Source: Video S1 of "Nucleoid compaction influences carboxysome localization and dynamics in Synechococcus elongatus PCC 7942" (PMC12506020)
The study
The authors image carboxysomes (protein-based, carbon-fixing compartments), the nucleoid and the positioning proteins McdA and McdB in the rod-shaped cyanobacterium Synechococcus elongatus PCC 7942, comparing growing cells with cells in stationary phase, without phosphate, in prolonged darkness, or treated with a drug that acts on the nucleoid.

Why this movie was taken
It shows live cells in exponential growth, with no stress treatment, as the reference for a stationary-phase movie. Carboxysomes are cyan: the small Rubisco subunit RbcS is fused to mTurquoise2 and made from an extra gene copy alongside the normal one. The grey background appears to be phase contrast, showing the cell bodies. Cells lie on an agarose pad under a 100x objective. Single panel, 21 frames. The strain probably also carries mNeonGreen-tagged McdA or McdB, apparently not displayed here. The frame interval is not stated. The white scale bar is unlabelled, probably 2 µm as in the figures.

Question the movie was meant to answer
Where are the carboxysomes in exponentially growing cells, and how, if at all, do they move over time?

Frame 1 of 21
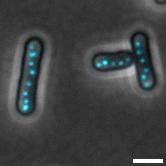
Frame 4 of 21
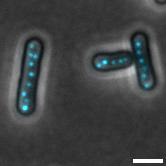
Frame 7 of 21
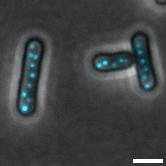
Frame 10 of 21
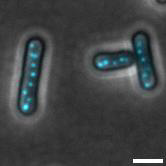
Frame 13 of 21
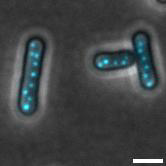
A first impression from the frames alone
A crowded carboxysome row buckles into a zigzag as neighbour distances become more even. In frame 1 the consecutive distances from the brightest pole look uneven: about 0.4, 0.5, 0.65 and 0.8 µm if the bar is 2 µm, read by eye from the sheets. By frame 12 the same row zigzags and the four distances look closer, about 0.55-0.75 µm, although spacing along the long axis stays tight near the pole. The sparser half stays nearly straight. The earlier notes report the zigzag and one spacing evening out, but not that sideways displacement may itself equalise true distances. Inference: mutually repelling cargo squeezed into a row can lower its energy by stepping sideways, like a buckling chain, so the McdA gradient may act across the width as well as along it. The zigzag arrangement is known; a live transition into it is less often seen. Frame 21 is slightly less even than frame 12, so chance remains possible.

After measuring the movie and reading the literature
Carboxysome steps sideways, evening spacing in one cell
In one of eight growing cyanobacteria measured, a carboxysome near the cell end shifted sideways so part of the row became a zigzag and neighbour distances grew more even; the arrangement and its explanation are already published for crowded carboxysomes.

In growing Synechococcus, the McdA/McdB system spreads carboxysomes over the nucleoid. The first reader saw the crowded end of one row become a zigzag while neighbour distances evened out, and proposed that repelling cargo buckles sideways. The cause could not be tested: this movie shows no McdA, no depth and no mutant.

The observation holds in that cell. In frame 1 the three carboxysomes nearest the bright pole are almost in line, with gaps of 0.45 and 0.49 µm, followed by 0.68 and 0.82 µm. By frame 12 the four distances are 0.55, 0.62, 0.65 and 0.73 µm. The main event is simple: the second carboxysome moves about 0.25 µm to one side, partly returns in frame 3, and settles there from about frame 6. Variation of true distance falls from 0.22 to 0.13; that of axial spacing only from 0.26 to 0.23. Sideways position thus does most of the evening, though two axial gaps also change by about 0.1 µm. The step is visible by eye. 'The row buckles' overstates it: a side-by-side pair in the sparser half was there from the start, and the trend weakens when one more distance is included.

It does not repeat. The same measurement finds the onset in the focal cell and in none of seven other exponential cells: 1 of 8. Three of those cells began with tighter gaps, 0.26-0.29 µm, and showed no such onset. Spacing became less even in four and, in the other three, more even mainly along the axis. Zigzag size was not significantly related to density in exponential cells and ran the wrong way in stationary ones. Confined random motion is therefore a serious rival. A partial roll is not excluded, since the moving spot dims, but a rigid roll would not change axial gaps.

The idea is known. The source paper marks hexagonal packing in exponential cells and draws staggered carboxysomes. MacCready et al. 2018 describe equidistant zigzag carboxysomes on crowded nucleoids, simulate a linear-to-hexagonal switch as cargo number rises, and explain that staggering keeps nearest-neighbour distance maximal. What I did not find in print is a live row making the change (searches 17, 18, 26-28, 34, 38). One recorded onset is a new instance consistent with a published model, not a new mechanism.

The deciding test is many cells tracked in 3D with McdA visible: do sideways steps start at the tightest gap, point toward higher McdA, and vanish without McdA?

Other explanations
(1) Confined random motion with excluded volume, about 35%. For: one event in 8 cells, a partial return in frame 3, opposite trends in four cells, tighter gaps elsewhere without buckling, no significant density-zigzag relation (8 exponential cells, rho 0.52, p = 0.18). Against: the new position lasted from about frame 6 to 21 and shuffle fractions are low.
(2) Partial roll of cell or nucleoid exposing a zigzag already present in 3D, about 10%. For: the second focus dims from amplitude 147 to 60-102 in frames 2-9, and the pair in the other half also opens slightly from frame 1 to 2. Against: two axial gaps change by about 0.11 µm, which a rigid roll would not do. Not excluded, no z-stack.
(3) Focus, drift or fitting artefact, about 5%. Against: outline width mostly steady, drift slow (about 2 px), step visible by eye. The pole focus is broad and probably clipped, so its position is less certain.
(4) Resolution bias: foci closer than the blur are separable only if offset. It may explain large sideways steps below 0.3 µm axial gap in S1-S3, not the focal triplet with axial gaps 0.34-0.58 µm in frames 1-9.

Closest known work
PMC6328274 (opened), MacCready et al. 2018 eLife. SAME: carboxysomes equidistant but kinked or zigzag, typically at high number for the cell or nucleoid; simulated McdA-seeking cargo switches from linear to hexagonal at six or more; a staggered conformation is said to maintain maximal nearest-neighbour distance, which is the first reader's mechanism. DIFFERS: in the passages read, stills and simulations rather than one live row changing. LEFT AS NEW: one recorded onset in one cell, with 2D against axial spacing measured.
PMC8262871 (opened by keyword): review linking nucleoid compaction to linear or hexagonal packing.
PMC7555275 (opened by keyword): diurnal positioning near the central line; only the abstract matched, no zigzag found.
PMC6328270 (opened by keyword): no match.
PMC4270457, PMC9662831 (not opened, search openings only): ParA spacing of plasmids.

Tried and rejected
Colour-difference localisation: too blocky from compression, replaced by green-channel fits. Automatic detection in 25 cells: spurious spots in the focal cell (11.6 foci on average), so its low percentile is not used. Density threshold: exponential rho 0.52, p = 0.18, n = 8; stationary rho -0.72, the wrong sign for crowding-driven zigzags, though it pools two unequal movies. Among exponential cells in a check, S1B's offsets made spacing no more even than shuffles (percentile 0.70) and most S3 cells were near 0.4-0.5. The zigzag-evenness correlation in the focal cell (-0.93) is partly forced by geometry. S3 fits include dim foci (minimum amplitude 14-28 in four cells), so small changes there are less certain. Not possible: cells lacking McdA, McdA in S1, z-stack, known frame interval.

